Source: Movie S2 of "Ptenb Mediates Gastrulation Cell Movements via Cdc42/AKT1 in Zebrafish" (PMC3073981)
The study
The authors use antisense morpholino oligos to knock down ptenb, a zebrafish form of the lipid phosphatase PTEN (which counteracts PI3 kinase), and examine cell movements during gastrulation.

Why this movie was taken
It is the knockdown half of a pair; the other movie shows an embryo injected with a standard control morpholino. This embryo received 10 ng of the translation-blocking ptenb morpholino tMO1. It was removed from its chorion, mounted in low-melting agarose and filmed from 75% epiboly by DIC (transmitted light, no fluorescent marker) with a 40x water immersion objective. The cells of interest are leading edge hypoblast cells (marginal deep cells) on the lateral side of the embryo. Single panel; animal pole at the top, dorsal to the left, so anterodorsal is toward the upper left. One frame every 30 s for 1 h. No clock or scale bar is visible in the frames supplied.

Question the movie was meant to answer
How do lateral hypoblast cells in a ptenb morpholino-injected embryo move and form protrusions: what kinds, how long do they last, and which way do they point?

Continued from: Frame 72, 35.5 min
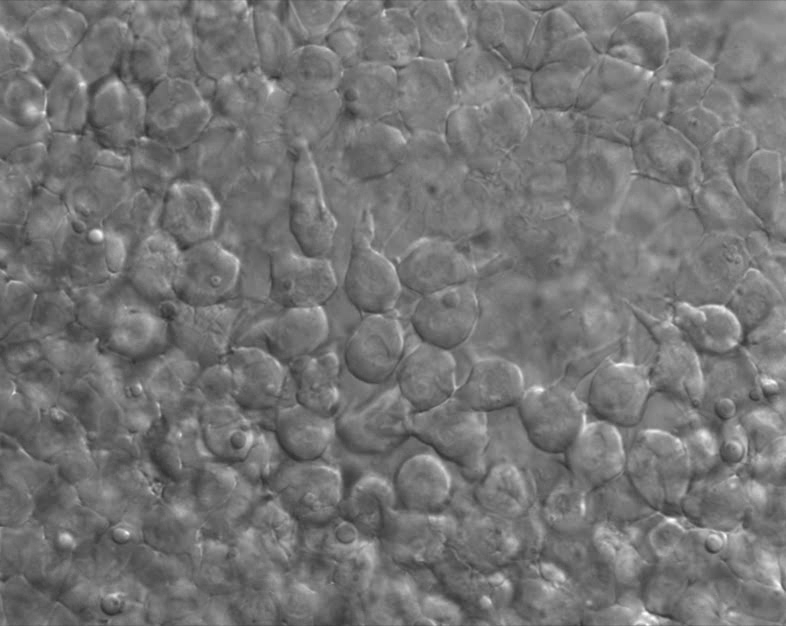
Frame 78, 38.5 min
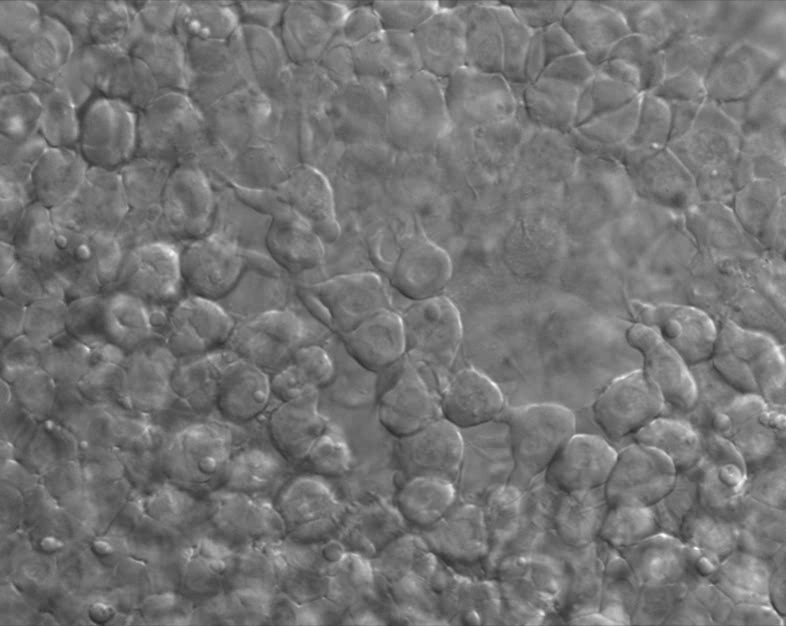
The hypoblast front now gains ground mainly through followers, and its protrusions swing dorsally. The former dorsal leader's long process thickens and shortens by 37.0 min, and its body gains roughly half a diameter after allowing for vegetal drift, so extension was partly converted into travel. The cell behind it moves animalward by nearly one diameter, tucks against the leader and, from 37.5 min, extends an anterodorsal process, suggesting that cell contacts aid its traction.

The more ventral neighbour absorbs its animalward process and rounds up by 37.0 min, then tapers dorsally. The cell beside it replaces a ventral strand with short animalward and dorsal processes within about 2 minutes, while a more dorsal cell extends ventrally toward the front.

Farther ventrally, the cell with the animalward-ventral strand loses it, trails fine vegetal strands, probably retraction fibres, and points dorsally to meet its neighbour. The outlying cell's anterodorsal process survives repeated tip changes, becoming a blunt lobe, with modest gain. Protrusions thus reorient quickly rather than lacking direction altogether.

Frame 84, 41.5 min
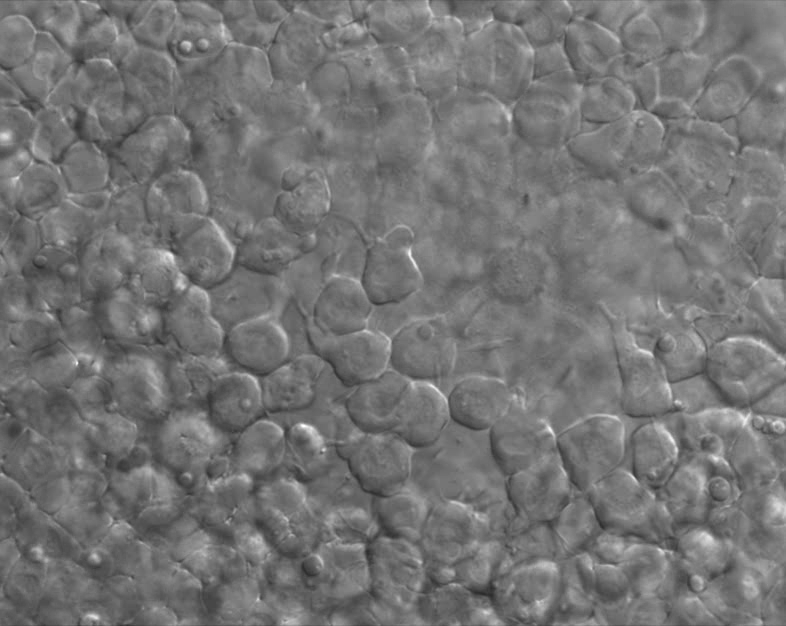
The hypoblast cells now shift mostly dorsally, and those movements tend to close gaps between neighbours. The former dorsal leader's animalward process rounds into a necked knob by 39.5-40.0 min and merges with the body by 41.0 min. The body holds its place against slight vegetal drift, so little of that reach became travel. Its follower loses the anterodorsal process and shifts slightly dorsally.

The next front cell ventrally draws its animalward projections into one dorsal strand that reaches toward the leader by 40.5-41.0 min, and its body moves about half a diameter dorsally, consistent with contact-based traction. Two more ventral front cells join by a fine strand at 39.5 min and are pressed together by 41.5 min.

The outlying cell's anterodorsal process, over 8 minutes old, again sharpens from a blunt lobe, with modest dorsal gain. Its ventral neighbour swaps a forked anterodorsal process for spikes pointing animalward and ventrally, and a central cell bears ventral spikes from about 40.0 min. Some protrusions thus persist while others lose aim; a PIP3 cause remains unproven.

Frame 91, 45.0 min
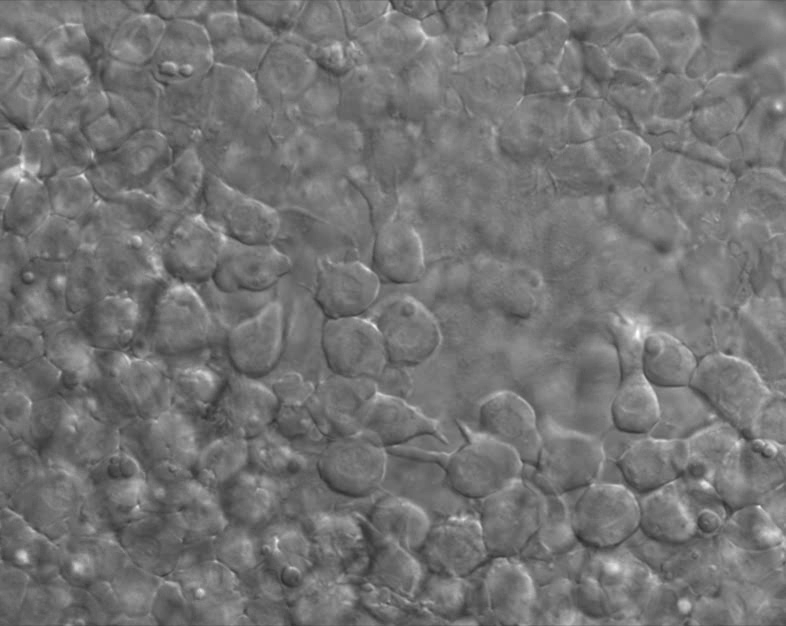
The hypoblast front shows protrusion lifetime and travel uncoupled. The central front cell drops its dorsal strand by 42.0 min, then extends a long, forked animalward process by 43.0 min. Its body gains about half a diameter relative to the vegetally drifting epiblast, consistent with traction. The former dorsal leader, which it had been reaching for, moves most of a diameter dorsally and ends tapered anterodorsally. The outlying ventral cell's anterodorsal process, now about 12 minutes old, instead thickens into a stalk with a frayed, fan-like tip, while its body only drifts with the epiblast. Actin is probably still assembling there without enough grip or contraction to haul the cell in. Its ventral neighbour's spikes vanish by 44.0 min.

Another central cell, just behind the front, aims a forked process animalward and ventrally for about 2 minutes, then rounds up. Between the two groups, one cell slides dorsally past its neighbour and extends a strand dorsally from 44.0 min, while a facing cell tapers ventrally toward it. Contact-seeking thus again competes with anterodorsal aim. A PIP3 cause remains untested.

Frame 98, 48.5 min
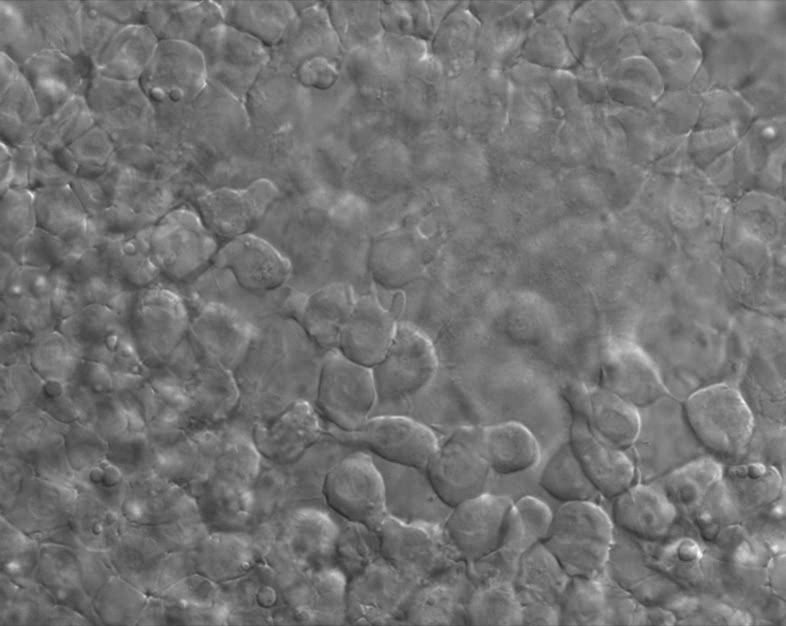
The ventral hypoblast cells now gain ground anterodorsally, mostly by moving alongside one another. The outlying cell draws its frayed stalk to a point by 45.5 min, bulges at the tip like a bleb at 46.5-47.0 min, then largely collapses it. Its body gains perhaps a third of a diameter relative to the vegetally drifting field, so the process apparently bore some late traction. The cell behind it extends anterodorsally from 47.0 min and slides beneath it, gaining more than half a diameter. The outlier's ventral neighbour shifts dorsally, pushes a thin process animalward from its tip, and stretches a thin tether to the cell it is leaving.

The central front cell loses its forked process by 48.0 min and becomes squat, with a modest gain at most. Just behind, a follower wedges animalward between two neighbours, bearing short fingers.

Between the groups, the facing strands meet by 46.0 min and the cells are pressed together by 47.0 min. This supports contact-seeking, and suggests that contact aids movement; a PIP3 role remains a guess.

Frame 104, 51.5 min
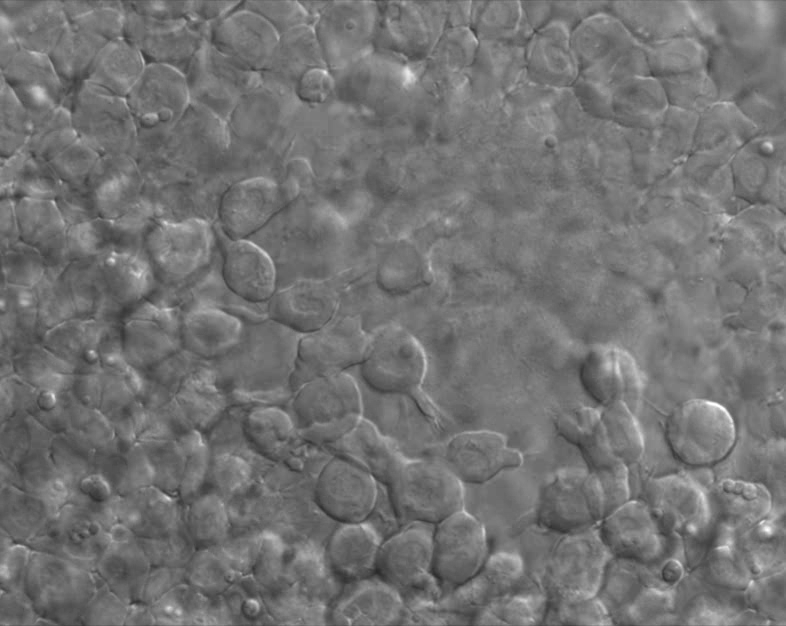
The hypoblast cells drop one animalward process and send new ones elsewhere, so body movement and protrusion aim diverge again. The tethered cell that has drawn ahead of the ventral outlier loses its thin animalward process by 50.0 min and rounds up with little advance, while its tether thins. The cell at the tether's other end bulges briefly near 50.0 min, then becomes very round; mitotic rounding is possible, but no division is visible. A cell behind the outlier stays stretched anterodorsally, ending in a fringe of short fingers.

The large round cell just behind the central front carries a thin ventral-vegetal strand from about 49.0 min and has a forked process there by 51.0 min, although its body keeps pace against vegetal drift. The process thickens and forks, so it looks like a new actin protrusion more than a trailing retraction fibre. A nearby cell shifts dorsally while a knobbed process points ventrally. Both the central front cell and the former dorsal leader aim knob-tipped processes animalward and ventrally, off the expected path; the central cell only keeps level with the drifting epiblast. Misaimed protrusions therefore do not fully block migration; PIP3 involvement remains a guess.

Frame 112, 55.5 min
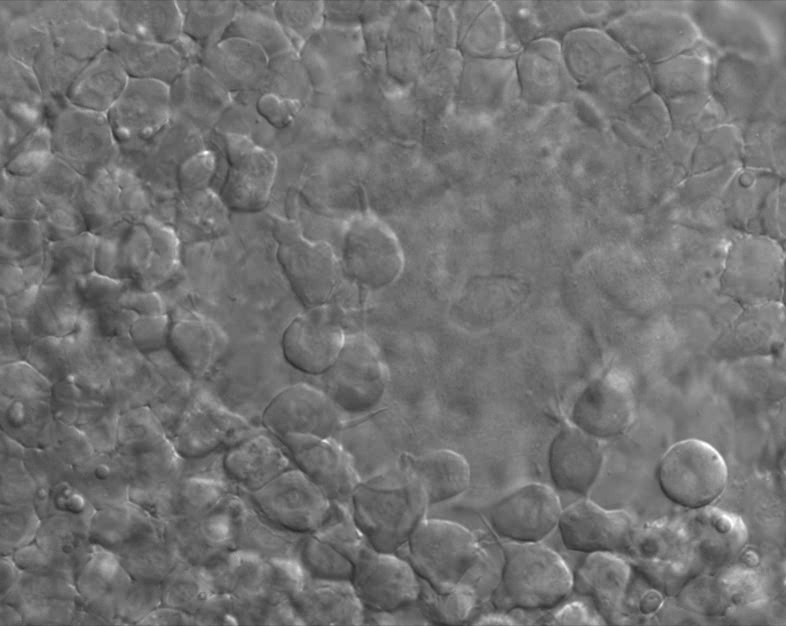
The dorsal hypoblast cells now make one of their clearest coordinated advances, with protrusion aim and body movement briefly matched. The former dorsal leader gains well over half a diameter animalward once the epiblast's vegetal drift is allowed for. The follower beneath it does best: it pushes an animalward lobe from 53.5 min and moves more than one diameter anterodorsally. The next front cell ventrally rebuilds its strands into one tapered process by 53.5-54.0 min, reaches toward the leader by 55.0 min, then fills it as its body gains most of a diameter, consistent with traction on a neighbour or shared substrate. The central front cell, now isolated on the yolk side of the gap, pushes an animalward lobe at 53.0 min, absorbs it, then bears a thin filopodium, gaining about half a diameter anterodorsally.

The large round cell drops its ventral-vegetal process by 54.0 min, but a neighbour sprouts a ventral one by 55.5 min. Ventrally, the leading cell's animalward spikes bring no gain, and its follower's anterodorsal spikes swing dorsally as its body becomes oval. The tether disappears by 53.5 min; its round partner falls behind without dividing, so mitotic rounding remains unconfirmed. Capacity for directed migration thus persists despite the morpholino, but unevenly.

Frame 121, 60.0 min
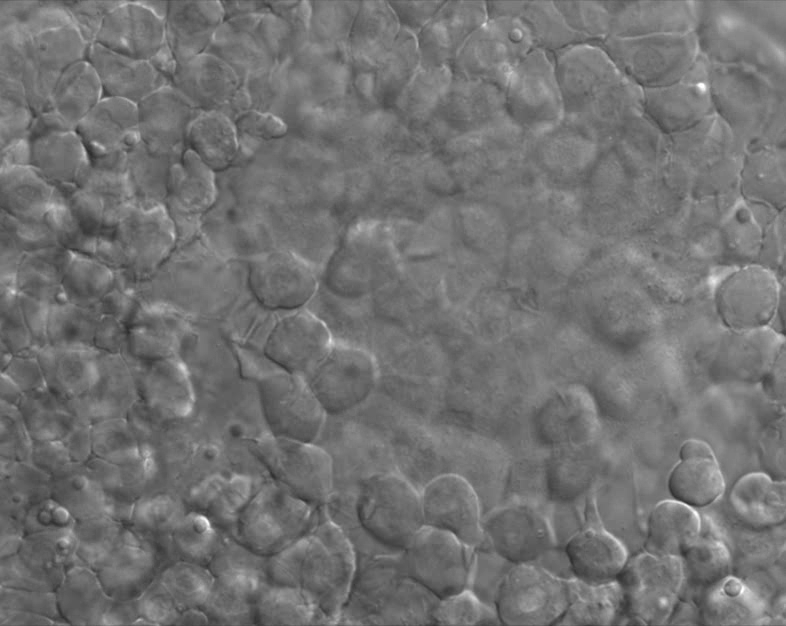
The round cell at the ventral front divides, ending the doubt about its rounding. It is still one body at 57.5 min, slightly lengthened, and by 58.0 min two smaller round cells touch in its place, about the size of half-volume daughters, with bleb-like bulges on their surfaces as is common during cytokinesis. The furrow itself closed between frames. One daughter bears a bleb-like cap again at 60.0 min. Its earlier stall therefore probably reflects mitosis rather than failed migration.

Elsewhere, protrusions swing dorsally. The front cell that had tapered toward the former leader now extends a dorsal process from 56.5-57.0 min, long by 58.0 min, but its body gains only about a third of a diameter. Two cells behind, a cell turns spikes into a triangular, lamellipodium-like sheet anterodorsally by 60.0 min. A dorsal follower drops its ventral tether and moves nearly one diameter anterodorsally. Misaimed protrusions persist: another cell bears ventral spikes at 58.0-59.0 min.

Over the hour, three tracked front cells end about three diameters farther dorsal, part of it shared with the epiblast, while the epiblast slides about five diameters vegetally past them. Net migration is therefore substantial even though single protrusions often bring little; any effect of Ptenb or PIP3 needs comparison with controls.

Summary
Lateral hypoblast cells crawl beneath the epiblast by extending actin-rich processes, gripping neighbours or substrate, and contracting; pressure-driven blebs can also push the membrane out. In this ptenb morphant, the cells had internalised and formed a fairly compact, partly polarised front at 0 min. Neighbours then extended and collapsed processes out of phase, and single processes often brought little travel (7-11 and 17-22 min), although some bodies followed (12-17 and 25-27 min). From 27 to 32 min front cells reached toward one another, and most of those strands were lost. Later movement was largely dorsal and often alongside neighbours (38-50 min), with a dorsal-group advance at 52-55.5 min. A ventral cell divided between 57.5 and 58 min.

The short steps add up. Three front cells followed for nearly the whole hour ended about three cell diameters farther dorsal, while the epiblast slid about five diameters vegetally and one to two dorsally. Relative to the epiblast they therefore moved about five to seven diameters animalward and about one dorsally. Epiboly and whole-embryo drift cannot be separated from this. From about 40 min the front loosened into dorsal and ventral groups with a wide gap. PIP3 was not measured.

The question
The cells form tapered processes, filopodium-like strands, short spikes, bleb-like lobes and, at 60 min, a lamellipodium-like sheet. Spikes and bulges often change within 0.5-2 minutes; many processes last 1-5 minutes, and a few about 12 (9-21.5 and 33-45 min). Many point animalward, anterodorsally or dorsally (14, 27, 35.5 and 55.5 min), but others point ventrally or vegetally (6, 16.5, 30 and 51.5 min). Bodies advance intermittently, with pauses. DIC cannot firmly separate blebs from actin-driven lobes, and protrusions were not tracked exhaustively.

None of these features by itself marks Ptenb loss. The paired control embryo also shows animalward processes and sideways strands between neighbours. In other work, normal lateral progenitors alternate straight runs, driven by directed actin protrusions, with bleb-rich tumbles that change direction (PMC5010735), and reported protrusion losses in lateral mesoderm imply a normal mean lifetime near 8 minutes (PMC11871229). What does differ between these two embryos is the sheet: the control front stays a nearly closed band for 50 min, while this one opens. With one embryo each, that is only a lead.

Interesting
First, aim and travel diverge. During its 12-minute animalward process the central front cell moved over one diameter dorsally in the field and rounded up at 22 min without an animalward shift there. Either the process steered while contacts pulled, or part of the movement was carried by the tissue. I am moderately confident in the divergence, but not in its cause. Imaging membrane, F-actin, myosin and a PIP3 reporter in control, morphant and ptenb-rescued embryos would test it.

Second, cells reach toward neighbours and move during or after contact (28-30, 44-47 and 54-55.5 min), while the front as a whole loosens. Contacts may provide traction yet be too short-lived to hold the group together. Confidence is moderate to low, since drift and focus also matter. Tracking in three dimensions, labelled E-cadherin and mosaic transplants could test this.

Third, the ventral cell's stall preceded its division (51.5-58 min), so mitosis may account for some pauses. Confidence in the division is high, but this is one cell. Histone and membrane reporters would show how often stalls coincide with mitosis in control and morphant embryos.

